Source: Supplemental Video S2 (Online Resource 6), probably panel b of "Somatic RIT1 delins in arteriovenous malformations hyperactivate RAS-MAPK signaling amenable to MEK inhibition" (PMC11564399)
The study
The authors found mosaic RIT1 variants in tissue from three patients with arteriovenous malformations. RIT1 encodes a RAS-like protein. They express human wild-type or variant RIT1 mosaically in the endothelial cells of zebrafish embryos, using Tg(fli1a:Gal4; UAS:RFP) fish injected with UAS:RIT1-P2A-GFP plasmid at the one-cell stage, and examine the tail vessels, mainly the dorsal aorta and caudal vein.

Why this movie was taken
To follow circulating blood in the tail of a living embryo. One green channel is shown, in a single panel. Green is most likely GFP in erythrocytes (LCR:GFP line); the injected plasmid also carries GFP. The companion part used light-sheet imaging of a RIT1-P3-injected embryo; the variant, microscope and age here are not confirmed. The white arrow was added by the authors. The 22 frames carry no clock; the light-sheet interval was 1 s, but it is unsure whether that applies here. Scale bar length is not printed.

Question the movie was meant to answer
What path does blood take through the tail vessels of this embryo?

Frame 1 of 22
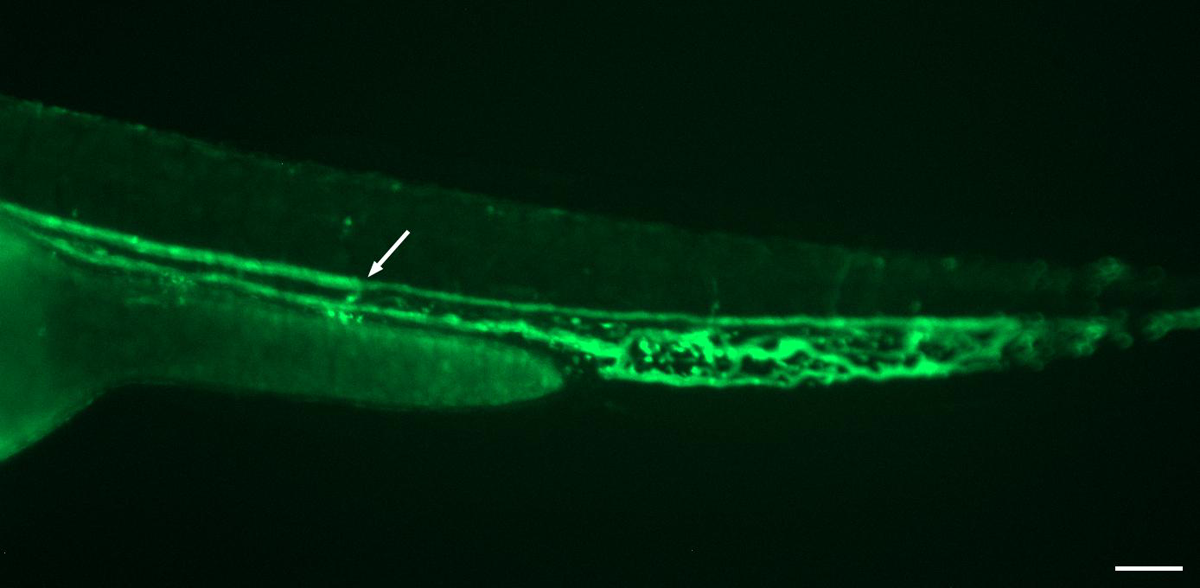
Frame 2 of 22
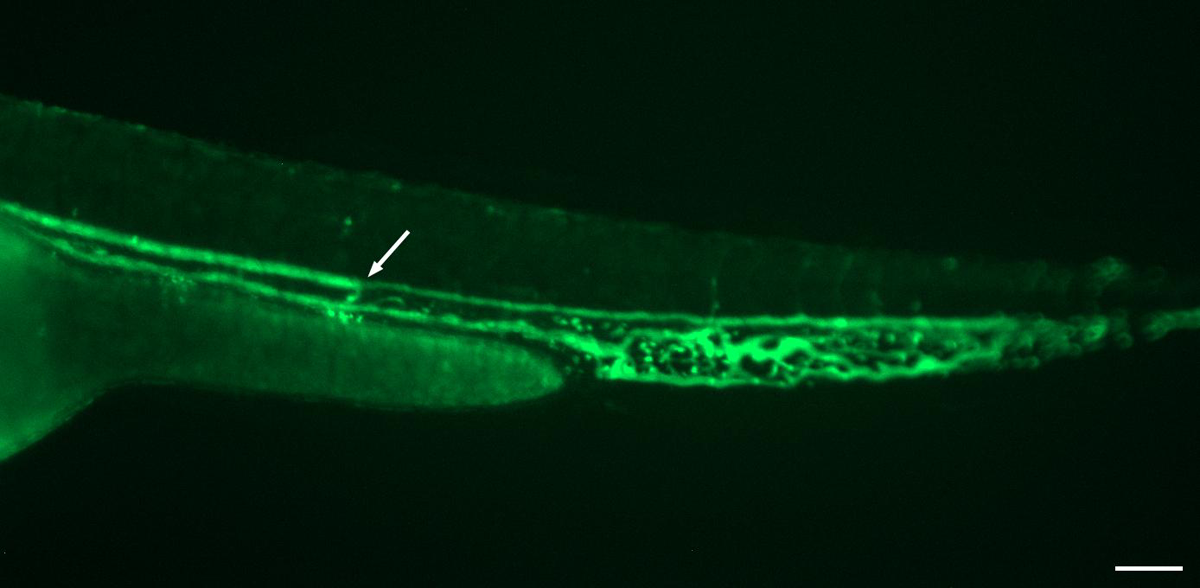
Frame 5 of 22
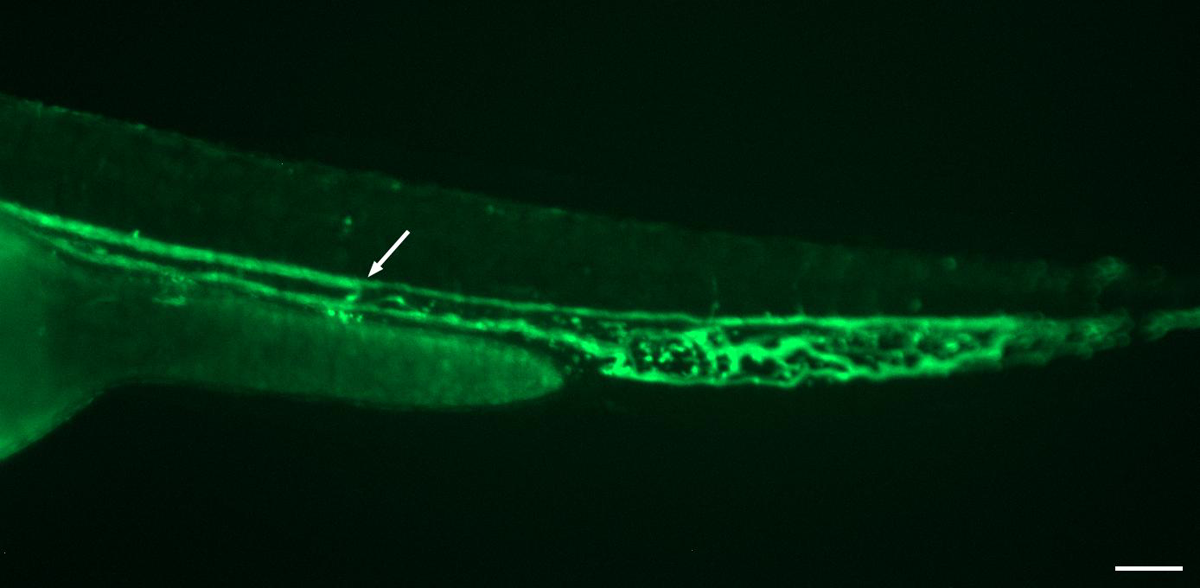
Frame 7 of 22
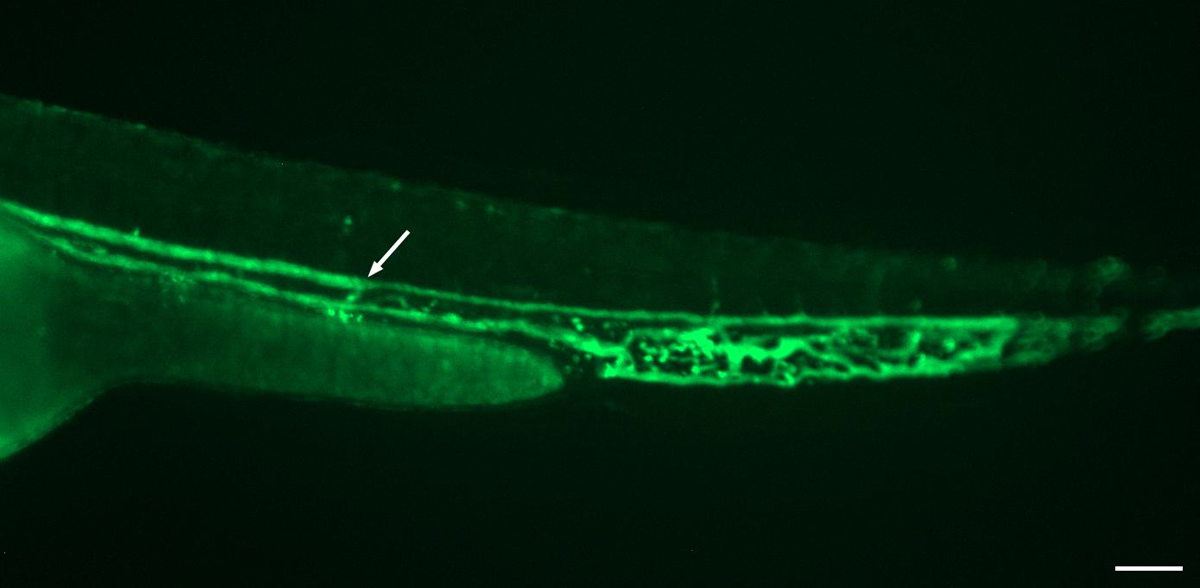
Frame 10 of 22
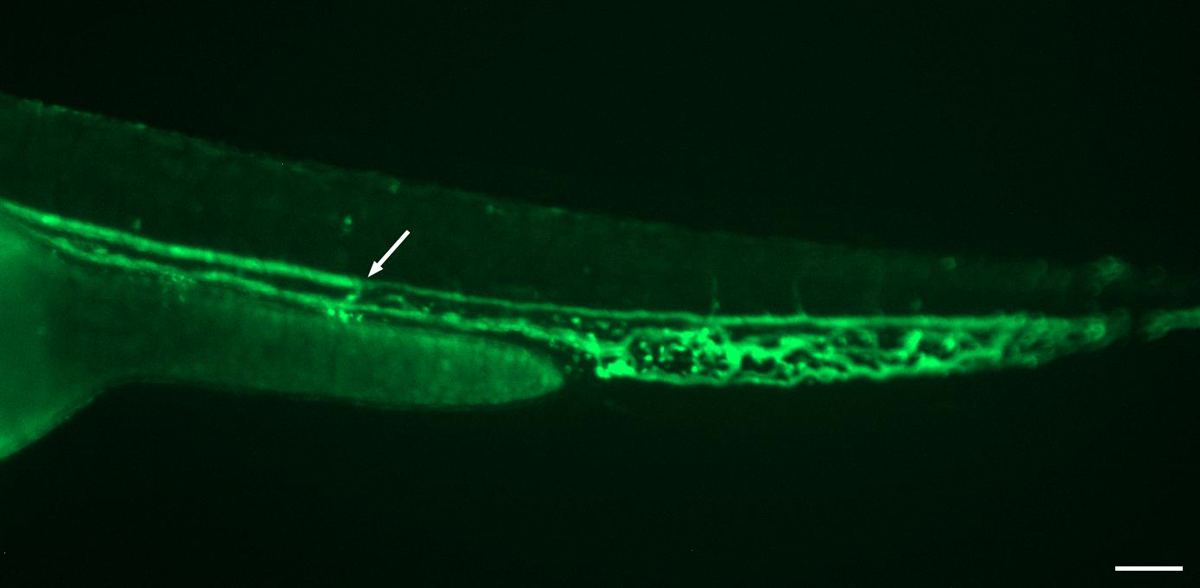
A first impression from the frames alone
The aorta is thin and dim only between the bridge and the plexus, then looks broad and bright again over the plexus. Seen: label narrows abruptly at the bridge and stays thin above the rear of the yolk extension, yet the dorsal track over the plexus is a broad, bright, continuous band in every frame. Established: no artery normally adds blood to the caudal aorta between these points, so diversion through the bridge alone should leave the whole distal aorta underfilled. Inference: the thin stretch may be a local narrowing next to the bridge, with fast, stretched-out cells inside and slower, denser cells beyond. A step caused only by lost flow is the rival reading, as are vessel tilt, depth of focus, or venous label overlapping the aorta at the plexus. A focal narrowing would make the malformation more than a simple hole between two vessels.

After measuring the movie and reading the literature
Tail artery's blood stream thins past a shunt
In one zebrafish embryo the glowing blood stream in the main tail artery drops to about two thirds of its width just past an abnormal artery-to-vein bridge, in all 22 frames, and then widens gradually toward the tail end; whether the vessel wall itself narrows was not tested.

What cannot be tested comes first. This is one embryo with one green channel, no clock, no wall marker and no matched control over the yolk extension. The movie shows a label step; it does not show that the wall narrows, or that the shunt caused it.

The supplement changes the background. The fish expresses MAP2K1 K57N, not RIT1, was reported as injected with fluorescein dextran at 2 dpf, and is presented as completely normal beyond the shunt.

The step is real. In 22 of 22 frames the track is narrower beyond the bridge, 1.62-fold in dorsal half-width and 2.74-fold in signal. Blur alone would roughly conserve signal, and the background is flat. The uninjected aorta has no thin stretch, though it was filmed in brightfield and only from the vent tailward.

The second half of the observation needs correcting. Over the front of the plexus the track is brighter but only 1.13-fold wider than the thin stretch (20 of 22 frames), and still narrower than ahead of the bridge in 22 of 22. Full width returns only near the tail end, and that broadening is on the ventral side, where plexus vessels touch or overlap the aorta.

I favour a long stretch that is both underfilled and narrower, at about 50%. The fall in signal is close to that of a smaller filled tube, and zebrafish arteries are known to narrow when flow is reduced (PMC11632009). Two measurements count against calibre as the whole story. Frame-to-frame variance rises about 4-fold, more than the lost signal predicts, and brightness later recovers faster than width. Sparser cells in a wall of normal width therefore remain a serious rival, at about 27%. The first reader's short pinch with fast, stretched cells is less likely because recovery is gradual; streak lengths neither support nor refute it.

Two cautions concern the source. Bright streaks pass briefly through some dark segmental vessels, which suggests labelled cells and sits badly with a purely dextran label, although other segmental vessels keep a steady signal. The scale bar seems about twice its stated length, judged by segmental spacing.

What is left as new is small: one apparent calibre step inside one aorta at a focal shunt. It qualifies the caption's 'completely normal' for flow and apparent calibre just past the shunt. It does not challenge the paper's point that this tail lacks the fused, dilated lesions seen with RIT1 variants.

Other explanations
(1) Lost flow only, normal-width wall with a thin stream of cells: about 27%. For: label behaves like cells, variance excess, later brightness rise with little widening. Against: sharp, stable edge over hundreds of pixels in a small vessel. Not excluded without a wall marker.
(2) Short stenosis beside the bridge with fast, stretched cells in it (first reader): about 10%. For: the narrowest, dimmest part is next to the bridge; brighter cells later could be slower ones. Against: recovery is gradual over many somites. The streak test is uninformative: with equal windows, half-lengths are 5.9-6.7 px ahead, 5.5-5.8 thin, 6.6-8.0 later, with overlapping ranges ahead and thin. My earlier statement that streaks are shorter does not stand.
(3) Normal decline of aortic size along the body: about 8%. Against: step coincides with the bridge; control shows no step, but not in this region. A calibre difference between trunk and tail is described in PMC11632009.
(4) Focus, depth or tilt: about 5%. Against: signal changes 2.7-fold, and blur roughly conserves it. For a contribution: edges are sharper where the track is thin (20-80% edge about 2.8-3.3 against 4.1-4.8 px).
Ventral plexus overlap probably adds to the late broadening but cannot make the step.

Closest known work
PMC11632009 (opened, passages) is nearest: zebrafish arteries follow a shear-stress set point, and slowing flow with tricaine for 2 h to 50 hpf narrows arteries in trunk and tail. Same: less flow, narrower artery, same age. Different: whole animal slowed, walls measured, no local shunt. Left as new: one example of an apparent calibre step within one aorta at a focal shunt.
PMC5873857 (opened, passages): mosaic endothelial MAP2K1 Q58del and BRAF V600E malformations in zebrafish; no aortic width beyond a shunt in the passages.
PMC10721208 (opened, passages): model of flow, cells and diameter in 2 dpf caudal vessels; no shunt.
PMC4337723 (not opened; abstract): shear set point in general.

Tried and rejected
Cell speed: no clock, cells not followable. Streak length: no difference between ahead and thin once windows are equal; the apparent shortening in a check came from unequal windows. Same-frame correlation to find a place where blood enters: 0.02 at x=760, 0.46 at x=710, others 0.23-0.51; uninformative. Entry of venous blood at x about 715: brightness step seen, but the later fall and a static fluorescent vessel beside it leave it unproven. Full FWHM beyond x=700 dropped because plexus vessels inflate it to 19 px. Bins at x about 370 discarded for the drawn arrow. Automatic finding of control segmental vessels picked false peaks.

